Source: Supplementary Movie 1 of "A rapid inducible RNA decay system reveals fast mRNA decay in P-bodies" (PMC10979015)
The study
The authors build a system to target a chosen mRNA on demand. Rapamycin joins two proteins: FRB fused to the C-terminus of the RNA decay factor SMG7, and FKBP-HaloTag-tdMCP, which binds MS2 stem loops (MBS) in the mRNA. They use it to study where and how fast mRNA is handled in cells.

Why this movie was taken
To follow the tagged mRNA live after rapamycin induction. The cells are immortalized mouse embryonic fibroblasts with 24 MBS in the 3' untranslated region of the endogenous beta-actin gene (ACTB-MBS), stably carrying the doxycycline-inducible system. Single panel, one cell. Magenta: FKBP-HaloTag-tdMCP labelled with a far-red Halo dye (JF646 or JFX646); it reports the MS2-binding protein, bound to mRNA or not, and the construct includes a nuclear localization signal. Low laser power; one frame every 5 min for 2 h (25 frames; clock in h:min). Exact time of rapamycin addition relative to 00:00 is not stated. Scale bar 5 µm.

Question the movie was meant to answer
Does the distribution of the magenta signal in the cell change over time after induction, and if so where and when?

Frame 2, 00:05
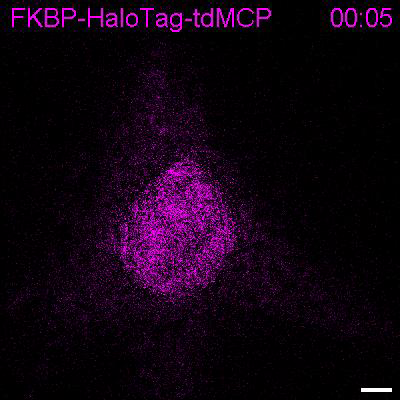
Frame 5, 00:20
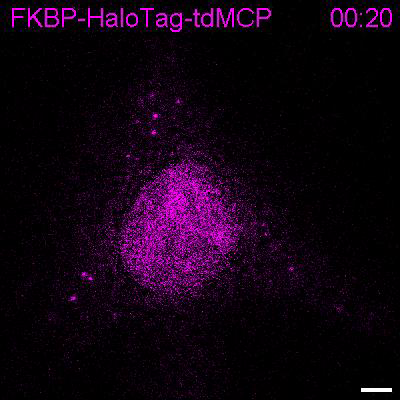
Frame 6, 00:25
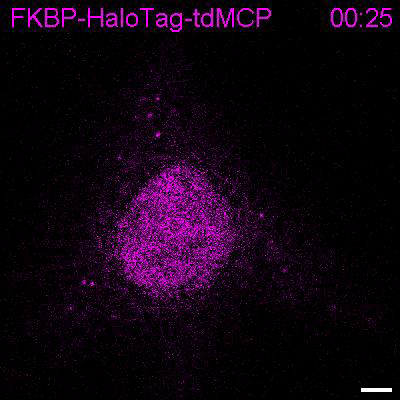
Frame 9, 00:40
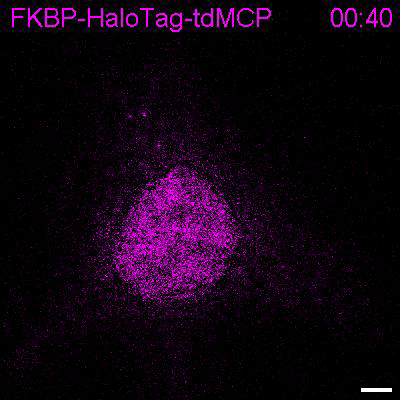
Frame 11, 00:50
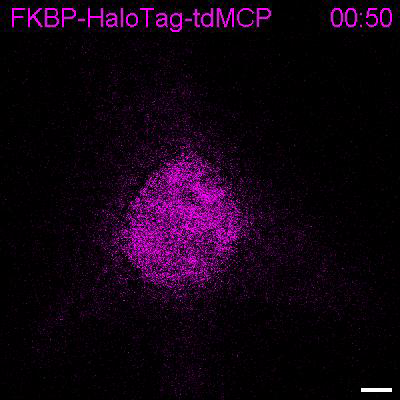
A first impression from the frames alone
The tdMCP granules form in one pulse and clear within about 35 minutes, although the rapamycin bridge should last. About 15 granules are clear at 00:10–00:15. They fall to about 11 at 00:20, eight at 00:25 and three at 00:40, and none is left at 00:45, when the nuclear edge is sharp. The FKBP-rapamycin-FRB bridge is normally very stable, so RNA-free tdMCP held on SMG7-rich bodies should have stayed. Its loss suggests that gathering needs several tdMCP copies on one intact mRNA, and that the granule signal ends when the 3' untranslated region is destroyed or the mRNA leaves. In that case the granules time a single pass through the existing mRNA pool, and later mRNAs are removed or dispersed before they can build up. SMG7 being used up or moving off the bodies, or a lasting focus offset, would look the same.

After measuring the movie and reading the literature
MRNA granules appear once, then dissolve within the hour
After a drug joins a decay protein to a tagged mRNA, bright cytoplasmic dots form, peak at 10-15 minutes and are almost all gone by 45 minutes, most likely because the mRNA is destroyed in them, as the source paper itself reports and tests.

Rapamycin joins FKBP-Halo-tdMCP, bound to beta-actin mRNA, to the C-terminal part of the decay factor SMG7. The first reader saw dots form once and clear, and asked why a stable bridge should let go.

The dots are real in the one cell of Movie 1: 1, 1, 17, 16, 11, 8, 6, 1, 3, 1 spots from 00:00 to 00:45, where 0-2 is noise, and the shape holds at four thresholds. One faint dot at 00:55-01:00 makes 'none left' slightly too strong. Total signal does not fall, the nuclear edge stays sharp and the movies are maximum projections, so bleaching and focus are poor explanations.

The other movies, one cell each, behave as they should. In the matching Movie 3 the tdMCP excess on P-bodies peaks at 15 min and ends at 9% of peak, while the P-bodies stay. Under strong light or arsenite (2 of 2) about half remains at 2 h. Without rapamycin (1 of 1, with arsenite) there is no pulse.

That is what is seen. The cause is untested in the movies: none shows RNA with tdMCP, and none lacks MS2 loops or has inactive SMG7. The paper's fixed cells fill most of this. FISH of the RNA follows the live curve, coding-region and loop probes share the granules at 30 min, XRN1 knockdown prolongs them, and a free fit puts exit from P-bodies near zero, though the model sits above the measured value at 60 min. The most likely reading, that signal ends with the RNA, is therefore the authors' own, stated for this very movie.

The reader's puzzle rests on SMG7-rich bodies. SMG7C is diffuse at steady state (14 U-2 OS cells), so a lasting bridge has nothing in a P-body to hold. Reviewer 1 raised nearly this point. SMG7C after rapamycin was not shown. That several tdMCP per mRNA are needed is untested, and that later mRNAs are dispersed is not supported, since the plotted experiments include DRB, which blocks transcription.

A side result: the nuclear share of tdMCP rises in 2 of 2 clearing cells, not in 1 arsenite cell with rapamycin, and falls in 1 without it. It is small and mask-dependent, and it would be ordinary for a protein with a nuclear signal.

Verdict: observation confirmed, explanation partly right, already in the source paper.

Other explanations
1) mRNA leaves P-bodies undegraded: for, tdMCP loss alone would look the same; against, total RNA near zero by 2 h, no-decay model fits poorly, free fit gives exit about zero, XRN1 effect. About 4%.
2) RNA-free tdMCP drawn to SMG7 bodies, then SMG7 used up or moved: for, the SMG7C control is pre-rapamycin, another cell line; against, SMG7C diffuse, RNA itself in granules on the same time course. About 2%.
3) Focus offset: against, maximum projections, stable nuclear edge, DDX6 spots persist. Under 1%.
4) Bleaching: against, total not falling in Movie 1 (end/start 1.05) or Movie 3 (1.17). Under 1%.
5) P-bodies dissolve: against, DDX6 spots persist in Movie 3, about 30 DCP1a bodies at 1 h; Movie 1 has no P-body marker. Under 1%.

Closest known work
PMC10979015 (opened; source): same observation, movie and explanation, with controls. Nothing about the granule pulse is left as new; only the small nuclear rise is not discussed in the passages read.
PMC9882958 (opened, passages; Drosophila embryo): unstable mRNAs and 3' fragments enriched in P-bodies, taken as decay there; differs in natural decay with no induced pulse.
PMC10936773 and PMC13197786 (abstracts only, not opened): MS2 mRNA imaging methods, no induced decay.

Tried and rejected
Loose thresholds (12-20) counted noise. Focus and bleaching rejected. The late-spot window in a check took in nuclear texture, so only (165,133) is used. Movie 2 nuclear segmentation was unstable and dropped. My earlier match of the nuclear half-time to the paper's cytoplasmic rate is withdrawn, since the disc measure does not keep the slow rise. Five searches found no other induced-decay granule pulse.

